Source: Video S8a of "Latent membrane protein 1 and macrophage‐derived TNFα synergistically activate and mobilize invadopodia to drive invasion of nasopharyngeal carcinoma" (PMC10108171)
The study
The authors ask how Epstein–Barr virus (EBV) and factors released by macrophages affect invadopodia, the actin-rich protrusions with which cancer cells digest surrounding matrix. They image human nasopharyngeal carcinoma cells on fluorescent gelatin.

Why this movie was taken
It compares single live NPC43 cells lacking EBV under four conditions, in columns from left to right: Control, LMP1 (cells expressing the EBV latent membrane protein 1), TNFα (cytokine added, 10 ng/ml in the related figure), and LMP1+TNFα. Top row: merge of LifeAct (red, labels actin filaments) and FITC-gelatin (green; loss of green means digested gelatin). Bottom row: LifeAct alone. Text at the right is a printed caption. Confocal time-lapse; no clock or scale bar is visible in the frames supplied. The text mentions a 60 h time course, but the frame interval, and whether the movie spans all of it, are not given.

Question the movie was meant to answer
How do actin structures and the gelatin under the cell behave over time in each of the four conditions?

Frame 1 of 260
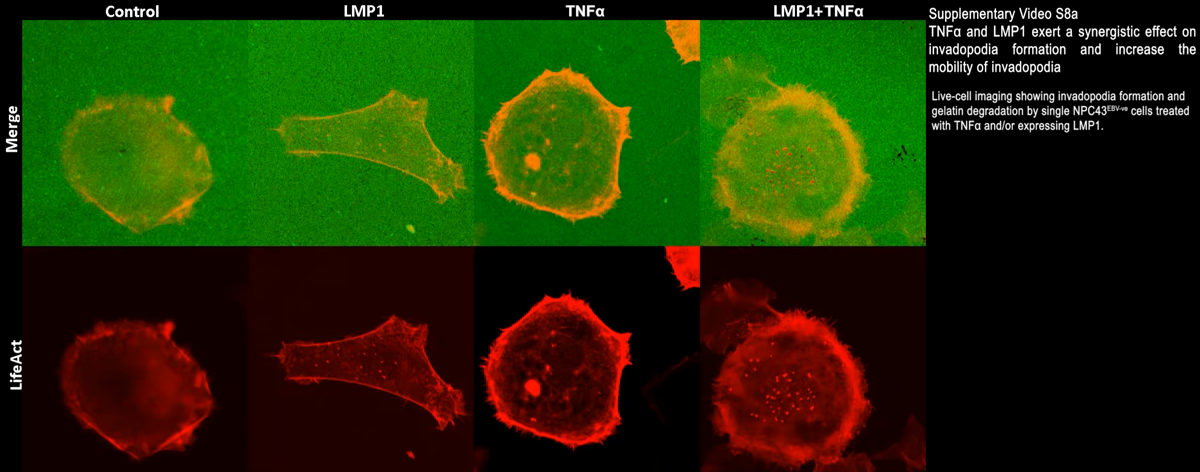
Each nasopharyngeal carcinoma cell sits on a thin gelatin film that it can grip and, if it builds invadopodia, digest. In other cancer cells, invadopodia begin as Arp2/3-branched actin cores on the ventral membrane, organised by cortactin and Tks5 (PMC5099927), and become degradative once MT1-MMP is delivered to them. LMP1 signals constitutively, much like an always-on CD40 receptor (PMC3118807), and TNFα acts through its own receptors. Both can activate NF-κB, so the experiment asks whether a viral and an inflammatory signal together drive more invasive actin than either alone.

At the start the cells already differ. The control cell keeps its LifeAct-labelled actin mainly at the cortex, with no clear ventral puncta. The LMP1 cell is elongated, with small actin dots scattered along its body. The TNFα cell has a strong, spiky cortex, a few puncta and one large actin mass too big for a typical single invadopodium. The LMP1+TNFα cell carries dozens of discrete dots clustered centrally, probably invadopodial cores.

Under and beside many of these central dots the gelatin is already slightly dimmer than around them, so the doubly treated cell has probably just begun to digest. The dots in the other cells lie over intact gelatin and remain candidates. A group of dark gaps beside the doubly treated cell, with no labelled actin above it, could be earlier digestion or coating defects. With one cell per condition, shape differences may be individual variation.

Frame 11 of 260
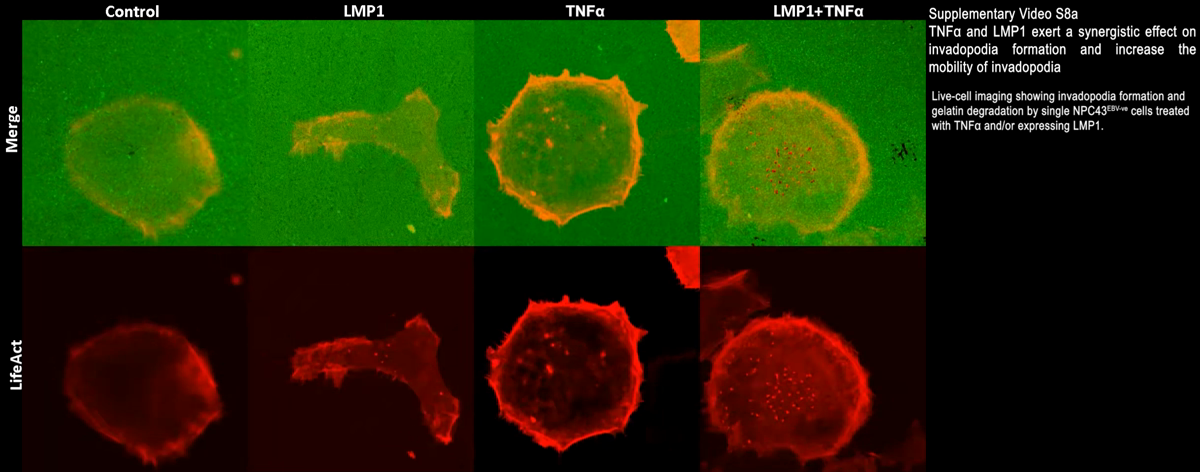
The doubly treated cell is already digesting its matrix, while all four cells remodel their peripheral actin. In the LMP1+TNFα cell the central cluster of dots holds its place as the margin reshapes, and the faint dark specks among the dots become distinct and several times larger in area. Actin cores and gelatin loss coincide there, which identifies many of these dots as working invadopodia.

In the TNFα cell, the large actin mass shrinks early and is gone by mid-interval, while smaller puncta persist or appear elsewhere. That fits a transient actin assembly, perhaps around a macropinosome, better than a stable invasive structure, though it could have left the focal plane. Its cortical spikes also grow and regroup into broader points, as filopodia and retraction fibres would. The gelatin beneath it is still intact.

The LMP1 cell changes from a taut, wedge-like shape to a bent one, with a ruffled end and fewer distinct dots. Its adhesions and contractility are probably being redistributed, so its puncta seem less settled. The control cell shifts its edge and cortical actin without building clear puncta.

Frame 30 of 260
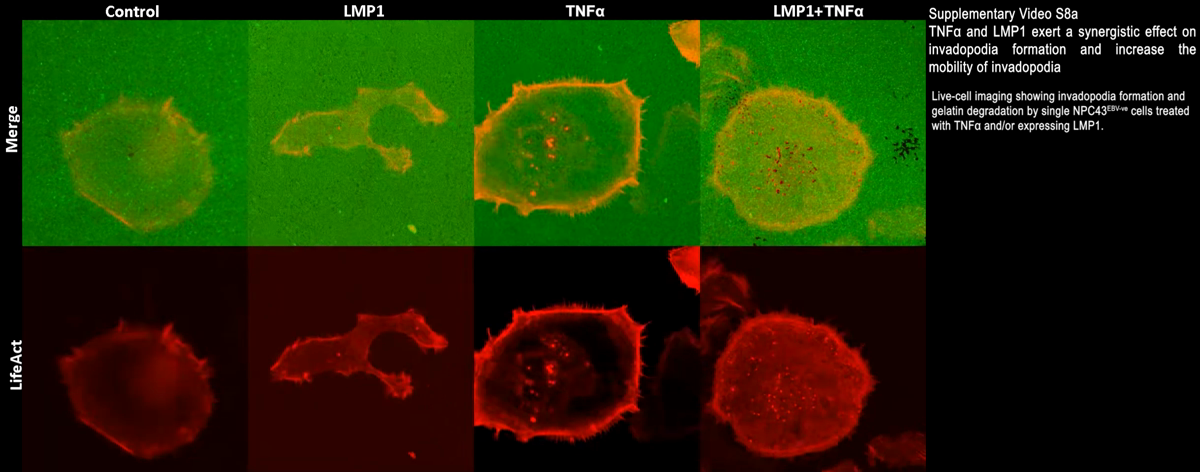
The TNFα cell now begins to digest its matrix. Late in the interval the gelatin darkens in small rings around its brightest central puncta, at about three sites by the end; bright LifeAct over the ring centres probably hides the loss directly beneath. These long-lived puncta are therefore probably maturing into invadopodia. Separately, a large actin patch flashes beside them around frame 20 and is gone almost at once, followed by a brief cluster of fine dots on the other flank. Such bursts leave no mark in the gelatin, so they look like transient assembly. The cell meanwhile spreads and becomes polygonal, with straight actin-rich edges between pointed corners, as expected when a contractile cortex pulls between adhesions.

The doubly treated cell deepens its central field: the dark area among its dots roughly doubles, while the dots persist although the margin reshapes. The invasive actin seems to be maintained independently of edge remodelling. MT1-MMP has probably reached these cores, though no protease is labelled.

The LMP1 cell invests mainly in shape change. One arm thins into a strand, then its distal end lets go and retracts late in the interval while another protrusion extends, without clear digestion. The control cell grows a few edge spikes but no puncta; its single dark gelatin spot is unchanged.

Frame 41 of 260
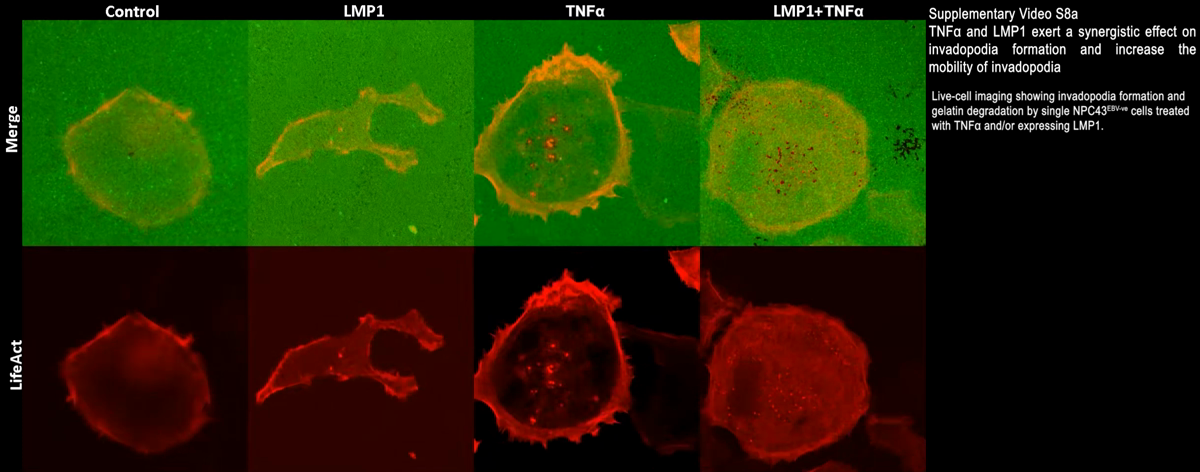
The TNFα cell sends a wave of actin assembly through its interior. A compact LifeAct patch appears beside the central puncta, breaks into a band of fine dots and streaks that sweeps toward both sides of the cell, then fades from the interior as a broad ruffled protrusion grows at one edge. This resembles ventral actin waves known in other cells, which depend on actin polymerisation, PI3K and Rac1 and contain Arp2/3 (PMC3206032), and it may feed the protrusion. The large mass in the first frame may have been such a wave rather than a macropinosome. The central puncta outlast it, and the gelatin rings around them widen and darken to about seven sites, so the stable puncta digest while the wave crosses without a trace.

The doubly treated cell spreads into a smoother outline and its actin dots lose contrast, while the central dark specks remain: digestion records past activity even where cores fade. That field has almost stopped growing, and small new specks appear under the cell well outside it. More emerge in the patch near its border with a neighbour, whose cell made them being unclear.

The LMP1 cell stretches one end into a taper; the control only reshapes its edge. Neither shows new digestion.

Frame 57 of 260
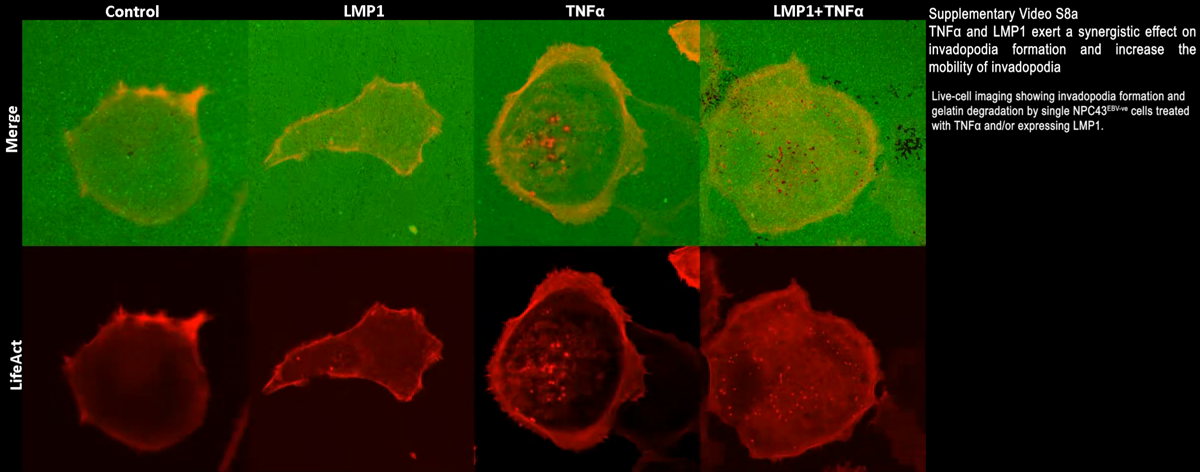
The TNFα cell keeps firing internal actin waves, which strengthens the wave reading. A patch forms beside the central puncta, becomes a band along one flank, then breaks into patches and fine dots that move around the cell body; by the end, streaks fill the opposite flank. Such recurrence suggests an excitable Arp2/3 network that recovers and reignites. The brightest puncta outlast each pass, and the dark gelatin around them nearly doubles in area at the same sites, so digestion is tied to the stable puncta. Meanwhile its broad protrusion extends quickly, then draws back into a rounder, thick-rimmed margin.

In the doubly treated cell, actin dots regain contrast and now also lie well outside the central field of dark specks. The earlier fading was therefore not lasting disassembly; focus may contribute. Outlying dots are digesting as well: dark specks double in area outside the centre, and a fresh arc of them appears along one flank at the cell edge. New or relocated cores are probably receiving protease there while the central field stays the same size.

The LMP1 cell stays forked, then late and abruptly fills the gap between its arms with a thin lamella. The control builds a strong edge ruffle but no puncta. Neither shows new digestion.

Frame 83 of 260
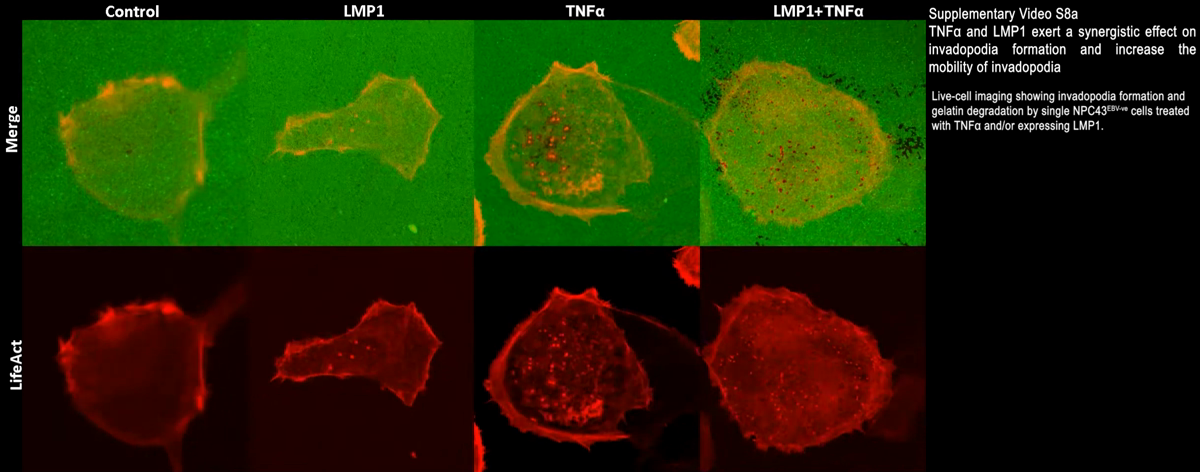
The TNFα cell keeps igniting actin waves, and their contrast with its persistent puncta is informative. Fine dots sweep the flank opposite the main cluster and fade. New patches then appear near the margin, a dense burst flares centrally, and the latest patch lies at another flank. The gelatin under these passing patches stays fluorescent, whereas the longer-lived puncta sit in dark pits, now at more than a dozen sites. The puncta are therefore probably digesting invadopodia, while the waves are not.

The doubly treated cell keeps adding digestion outside its original field. Small dark specks nearly double in number toward its margins, among scattered dots, while the central field keeps its size. This fits core turnover or movement into fresh gelatin better than deepening of the old pits.

The LMP1 cell retracts its pointed tail into a blunt end, and dots stand out in that arm without visible digestion. The control cell cycles through edge ruffles, still without puncta; a slender, faintly labelled neighbour swings against its flank midway and stays there, with its ends extending beyond the control.

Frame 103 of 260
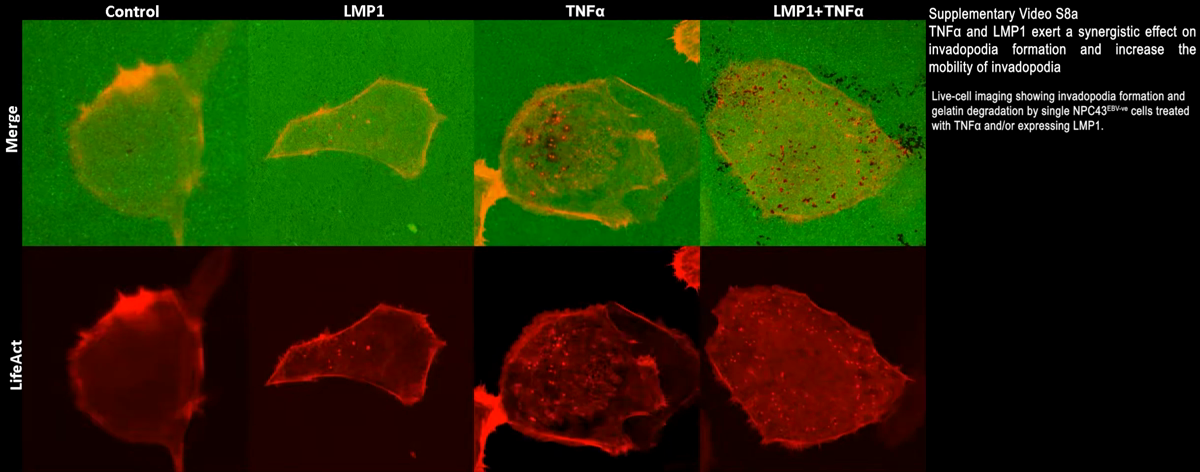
The doubly treated cell speeds up its digestion away from the centre. Small dark gelatin specks, many paired with LifeAct dots, more than double in total area outside the original field and crowd toward the margins, so many outlying dots have matured into invadopodia. Because lost gelatin cannot regrow, scattered small specks fit cores that turn over or move on rather than deepening one pit. Its tapered end also reaches the pitted gelatin at the neighbour's border, so ownership there stays uncertain.

The TNFα cell's dense actin burst breaks up quickly. Fine dots and streaks then fill the interior, and a ruffled protrusion grows toward, and apparently over, a faintly labelled neighbour. The neighbour's own LifeAct signal climbs more than twofold as they overlap. The main puncta stay over the same dark gelatin spots, supporting local, long-lived digestion. Late on, another bright cell reaches its opposite edge.

The LMP1 cell draws its blunt arm back into a taper, and the control concentrates ruffling at one edge beside its slender neighbour. Neither shows new digestion.

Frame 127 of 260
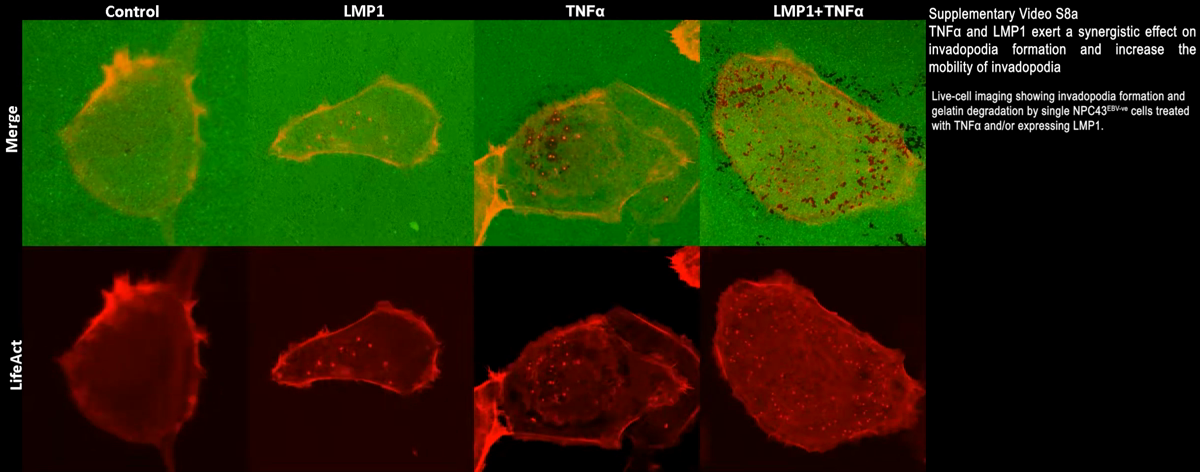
The doubly treated cell is now digesting most actively near its margins. Dark gelatin specks there multiply and enlarge into dense arcs behind opposite edges, with LifeAct dots among them, while the original central field gains little. Newer cores near the periphery are probably receiving protease, as expected if invadopodia turn over and re-form as the cell spreads. Its tapered end broadens over the pitted border with the neighbour, so some holes there may be inherited.

The TNFα cell's interior actin quiets: the dots and streaks from the last burst thin out, and its protrusion over the neighbour breaks up and regrows. Its main puncta outlast this over the same dark patch, so its digestion stays local.

The LMP1 cell now shows more distinct dots along its body as its taper blunts, yet the gelatin beneath remains fluorescent. These may be immature, protease-poor cores or adhesion-linked actin. The control's ruffle spreads along the edge, weakens, then flares again into spikes, without puncta.

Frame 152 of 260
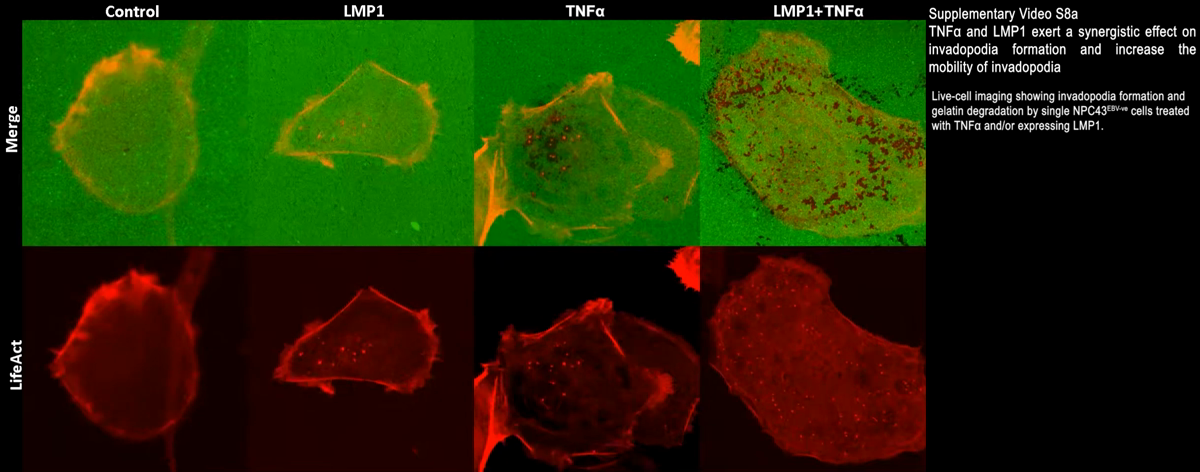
The doubly treated cell keeps widening its digested zones while it moves. Specks in the arc behind its lower margin enlarge and partly fuse into irregular patches, whereas the old central field hardly changes. It pushes a broad lobe out at one end and spreads along its lower side, while the flank between becomes concave. Its LifeAct dots are small and lose contrast but stay widespread, as expected if many short-lived cores add neighbouring bites to the gelatin, though none can be tracked individually.

The TNFα cell swaps interior actin dynamics for tension: residual streaks clear, straight bundles form along its edges, and the protrusion over the neighbour narrows to a point. A ruffled peak then grows on one edge, and late on a diffuse actin patch swells at the point, perhaps renewed Arp2/3 assembly. Its puncta persist over the same dark patch.

The LMP1 cell becomes triangular, with straight, probably contractile edges; its dots stay toward the tapered side over intact gelatin. The control only redistributes ruffles and spikes.

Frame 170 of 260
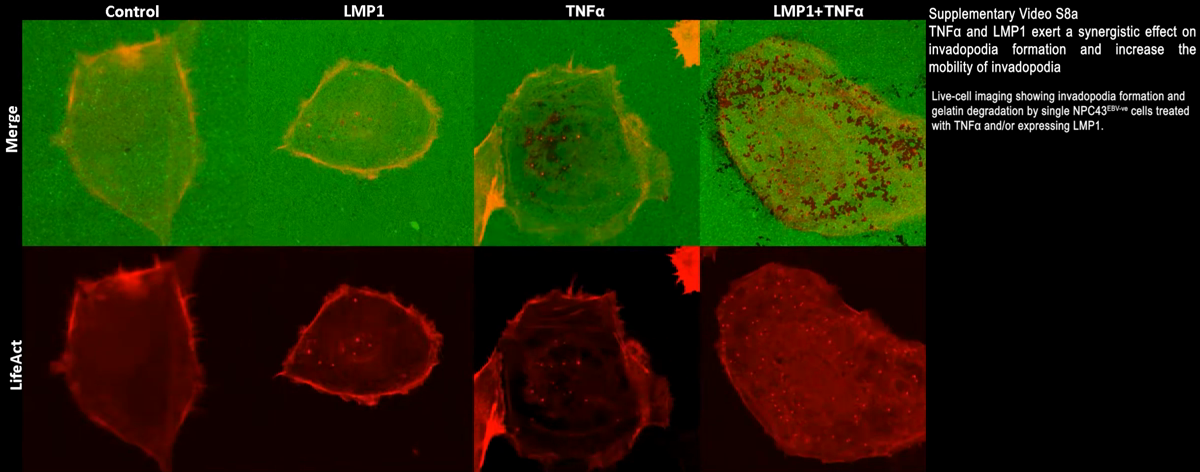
The doubly treated cell keeps digesting as it moves. It fills in its concave flank, and dark gelatin specks multiply beneath the newly broadened lobe and along its upper margin, while the lower arc gains only a little. LifeAct dots regain contrast and remain widespread. Invadopodia are therefore probably re-forming wherever the cell spreads, leaving older holes behind as a record.

The TNFα cell abruptly loses its pointed protrusion early in the interval, and the faint rounded area beyond it pulls in as one margin with it. That area began as a separate neighbour, with a clear gap between the two cells, but its LifeAct had risen about fourfold during their overlap. The cells may have fused, or the TNFα cell may have spread a thin lamella over the neighbour; no membrane marker decides. The withdrawn edge ruffles and folds, then partly smooths, with arc-like bundles near another margin that suggest actomyosin tension. Its puncta outlast this over the same dark patch.

The LMP1 cell rounds up and makes its first lasting pit: a single dark gelatin spot appears near its central dots early on and stays. The control's ruffle fades and flares again as its sides straighten and grow short spikes, probably filopodia or retraction fibres. Its lower end narrows along the slender neighbour overlapping that flank. It still shows no ventral puncta or new digestion.

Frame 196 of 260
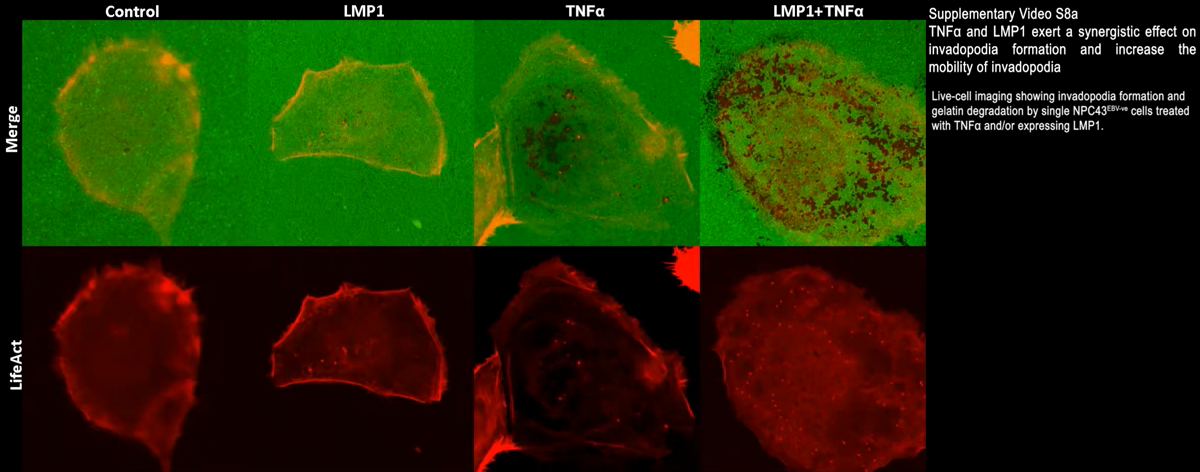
The TNFα cell spreads again where it had collapsed and digests there. A lamella advances from that side early in the interval and covers a small pit that had lain in the overlap with its neighbour before the collapse. LifeAct puncta then sit near the new margin, and that pit roughly doubles while a few tiny dark spots appear nearby, so digestion is no longer confined to the central patch. Above the main puncta, a streaky actin cluster forms, condenses to a compact spot and mostly fades, which marks it as transient assembly. Late on, a diffuse patch swells beside the advancing flank while the spiky upper edge becomes a smoother, peaked lamella.

The doubly treated cell broadens and rounds. Specks in its outer zones enlarge and merge into patches, especially toward the lower margin and the neighbour-side end, while LifeAct dots stay widespread. Overlapping bites by short-lived or moving cores would explain this.

The LMP1 cell respreads into a fan with a concave, actin-rich edge, probably under tension between adhesions. A second small pit joins the first near its central dots, so it does digest, though only slightly. The control rounds while ruffling without puncta. Its slender neighbour withdraws from the upper side and gathers under the lower end, so the thin tail there belongs at least partly to that neighbour.

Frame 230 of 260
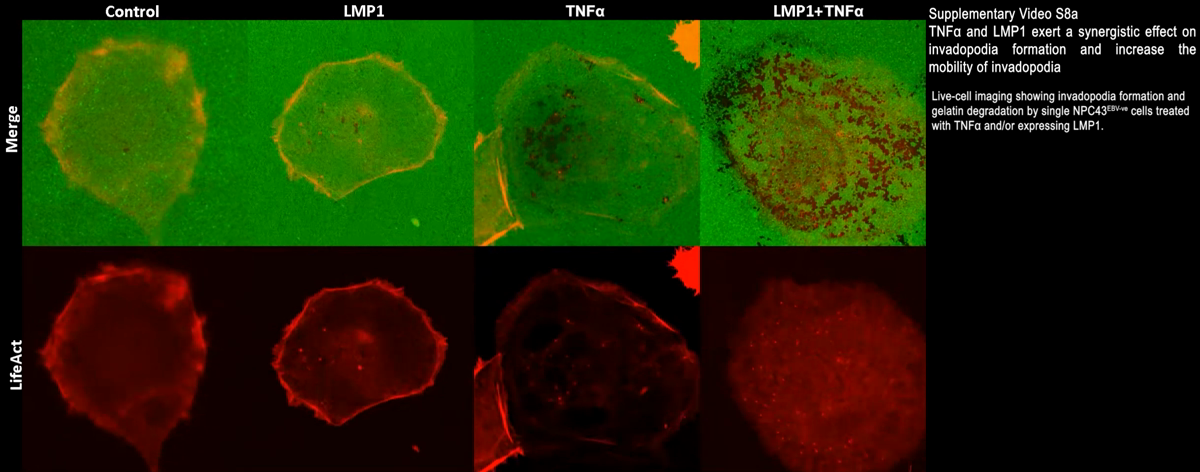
The TNFα cell opens a new front of digestion at its margin. Several dark gelatin spots appear beneath its upper, outward-spreading flank from about frame 210 and grow to a clear row by the end, while the central patch barely expands. Protease is therefore probably now reaching cores near the spreading edge. Before this, the diffuse flank patch fades quickly, then patches and short streaks scatter through that side and mostly clear as the margin rounds outward, which resembles another wave of Arp2/3 assembly feeding a lamella.

The doubly treated cell is shifting away from gelatin it has already digested. Its upper, trailing margin withdraws gradually, leaving dark holes with no LifeAct above them. This separates the two readouts clearly: invadopodial actin travels with the cell, while the gelatin keeps the record. Dots remain widespread beneath the body, some sharper near the withdrawing side, and the holes elsewhere grow only modestly.

The LMP1 cell fills its concave edge and becomes a rounded polygon, probably as tension is released or new adhesions form. Fewer, brighter dots stand out late, and its pits increase to about six and triple in area, so its digestion is sustained though sparse. The control keeps ruffling without puncta, with its neighbour still overlapping its lower end.

